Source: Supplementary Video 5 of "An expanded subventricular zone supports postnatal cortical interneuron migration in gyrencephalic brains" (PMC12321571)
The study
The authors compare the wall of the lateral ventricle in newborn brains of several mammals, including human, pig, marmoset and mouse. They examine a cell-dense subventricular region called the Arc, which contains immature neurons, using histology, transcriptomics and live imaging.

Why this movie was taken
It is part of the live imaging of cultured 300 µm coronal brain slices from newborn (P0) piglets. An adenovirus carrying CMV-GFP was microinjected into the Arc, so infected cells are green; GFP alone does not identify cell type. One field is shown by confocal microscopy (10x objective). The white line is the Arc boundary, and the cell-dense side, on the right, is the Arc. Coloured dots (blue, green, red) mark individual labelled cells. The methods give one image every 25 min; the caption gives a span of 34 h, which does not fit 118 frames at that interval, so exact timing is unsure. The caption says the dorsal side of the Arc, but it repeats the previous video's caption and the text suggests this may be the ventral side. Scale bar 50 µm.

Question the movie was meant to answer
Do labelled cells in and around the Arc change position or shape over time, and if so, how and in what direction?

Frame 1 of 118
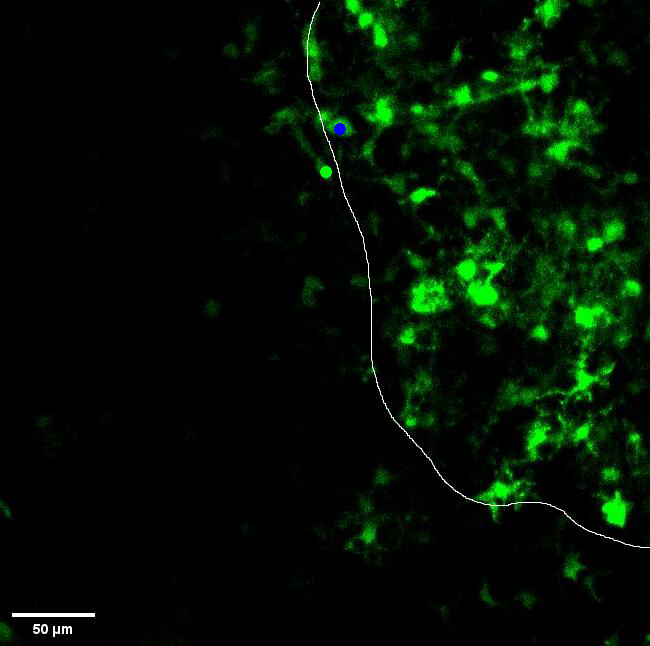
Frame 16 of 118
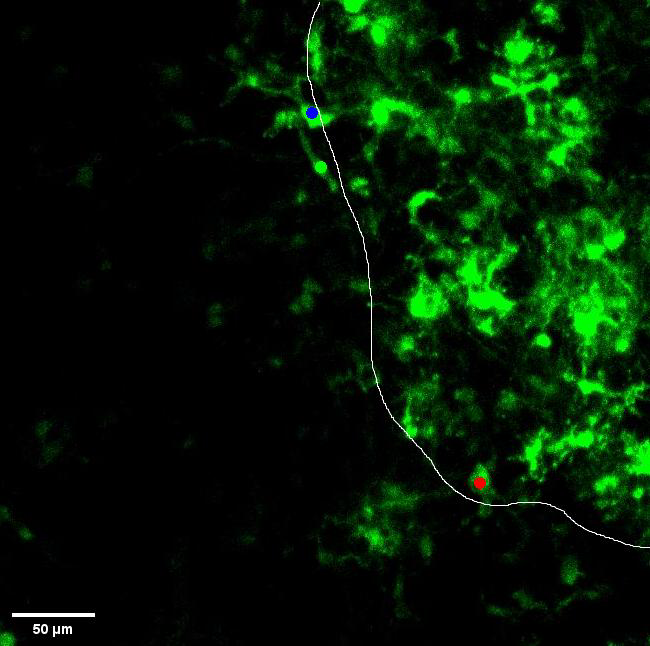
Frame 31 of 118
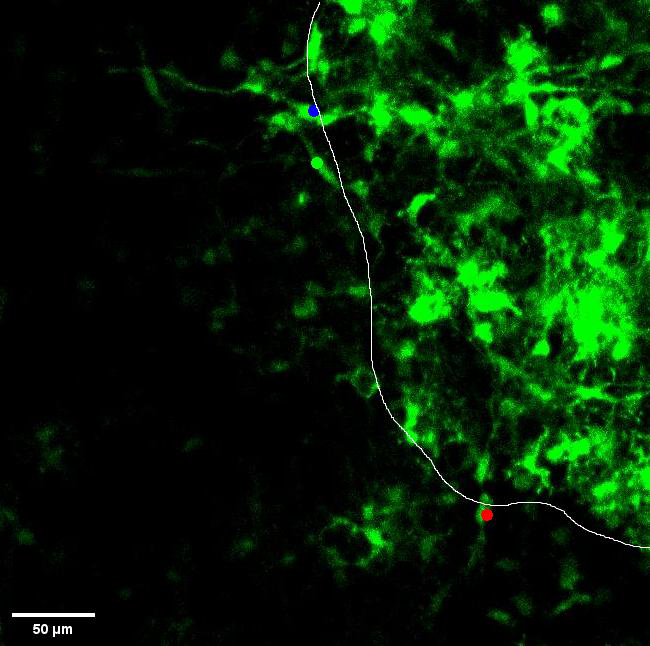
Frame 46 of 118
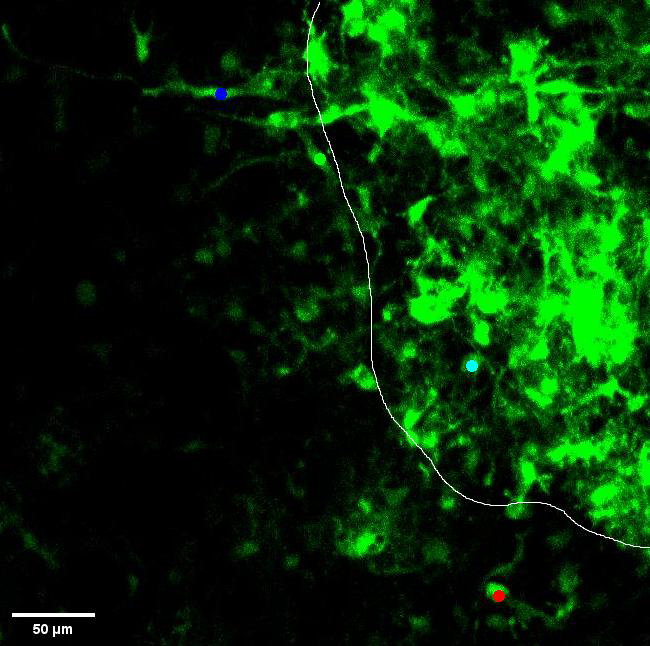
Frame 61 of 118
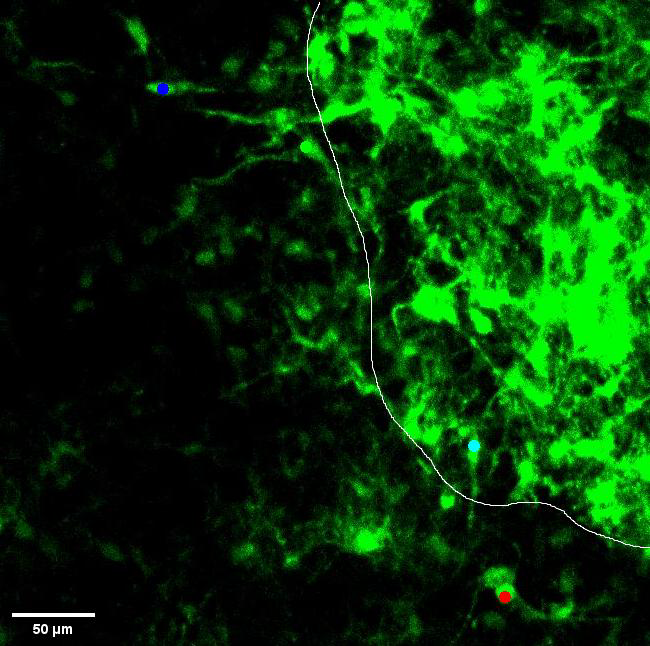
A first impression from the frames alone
A cell apparently divides on the Arc border and its two halves leave in opposite directions. Seen: the red-marked cell draws in its process, becomes compact, then appears as two similar bodies. One crosses the line with a process ahead of it. The other moves roughly 40 µm back into the Arc behind an inward-pointing process. Established: young neurons in the rodent rostral migratory stream can divide while migrating, and glial precursors and microglia can also divide. Inference: the border could be a place where a cycling precursor splits, so that one daughter leaves and one returns to the reservoir. Sisters taking opposite routes would mean direction is not simply inherited or set by one field-wide cue. A hidden overlapping cell remains possible.

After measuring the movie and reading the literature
Migrating cell divides; daughters leave in opposite directions
In cultured newborn pig brain, a cell marked as migrating out of a young-neuron reservoir appears to divide beside its edge, one daughter moving out and the other about 40 µm back in. This in-and-out pair is clear in one of six division-like events in two movies, and three of the six lie well away from the edge.

What cannot be tested comes first. There is no chromatin marker, z-stack or stain of these cells, so division is inferred from shape and cell type is open. The saturated Arc hides any divisions inside it, so nobody can say from this movie whether the border is favoured.

The first reader saw a real event. A two-ended cell sits about 13 µm inside the Arc line as one body. It brightens at frame 27, has lost both processes and is round at frame 28, stretches at frames 29-30, and is two bodies with processes pointing apart at frame 31. The outer one crosses the line and is 45 µm away by frame 37. The inner one pauses, then moves into the Arc, 40 µm from the start by frame 36.

Some measurements count against a simple reading. The recording has a discontinuity at frame 30-31, just where the bodies part. The brightness is clipped, one of two control blobs also rose by 20%, and the daughters' measured areas are unequal, partly because of the dot. Beyond frame 36 the inner body is followed only by eye. Round-up and stretching come before the discontinuity, and I keep division at about 92%.

I count six division-like events in two movies, two of them only probable. Three lie more than 60 µm outside the Arc, so the border is not shown to be a special place. Sisters part along one axis in four of six and stay close in two. The clear out-and-in pair is one of six, with one possible second. Division geometry is the simplest reason for the first hours; a directed return is untested. Frames 56-66 warn that two cells meeting and parting can imitate a split.

Slices were kept in FGF-2 and EGF before imaging, which may promote division. Glial precursors look alike, and "mostly DCX+" does not identify these cells.

The paper reports cycling inhibitory precursors in fixed human tissue. Its text, Fig. 3 and Supplementary Figs. 13, 14 and 20 show no live division or inward sister. The red dot follows only the outward daughter. The nearest paper opened is a review stating that rodent neuroblasts divide while migrating (PMC8583928); process retraction before division is known to me by title only. What remains new is modest: live division-like events in piglet Arc slices and one out-and-in sister pair.

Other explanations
1. Two overlapping cells part (about 6%). Against: one round process-free body at frame 28, then elongation, then mirror-image processes. For: no z-stack, a discontinuity at the parting frame, unequal daughter areas, and frames 56-66 of this movie show two cells meeting and parting, which my detector ranked first. In that case two bodies stay visible throughout.

2. Focus step (about 2%): a real step exists at 30-31, but round-up comes three frames earlier and the field shift is 0.3 px or less.

3. Opposite departure is only division geometry. Favoured (about 70%) for the first hours: two clear pairs outside the Arc also part along the old axis. It explains less well the inner sister's later burst, seen in one cell.

4. Culture-induced division: FGF-2 and EGF before imaging, 5% FBS during it. Not excluded.

5. Glial precursor or microglia: open, because GFP is ubiquitous; a bright ramified cell at frames 1-12 is a separate body.

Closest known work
Nearest opened: PMC8583928 (review, passages): postnatal neuroblasts divide while migrating in the rodent rostral stream. Same: division during migration. Differs: species, route; sister directions not in the passages read.

PMC12321571 (source, opened): cycling DCX+ precursors, human, fixed tissue; no live division.

PMC2780296 (opened at passages): adult mouse stem and transit-amplifying cells non-motile, which contrasts with a motile dividing cell if it is neuronal. It cites Coskun et al. 2007, "Subventricular zone neuronal progenitors undergo multiple divisions and retract their processes prior to each cytokinesis": the closest by title, not found in PMC, not read, so it may already report sister behaviour.

Seen in search, not opened: PMC5290330 (human neuroepithelial cells retract and regrow processes), PMC6104045 (OPC asymmetric division), PMC9106110 (piglet SVZ).

Left as new: live division-like events in piglet Arc slices, and one out-and-in sister pair.

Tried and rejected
- First drift test anchored by the drawn line; replaced by line-free boxes, which showed little shift but a discontinuity at 30-31.
- Automatic round-blob list: too unspecific.
- Split detector: 5 candidates in Video 5 and 13 in Video 4; by eye 2 and 3 were kept. It missed frames 87-88, found by eye, so counts are not rates.
- Frames 56-66: rejected, two cells meet and part.
- Blue-dot jump, frames 31-34: rejected, the dot moves to another body already present.
- Frames 87-88: probable only, a third body lies against the upper half.
- Video 4 frames 17-21: probable only, beside a bright neighbour.

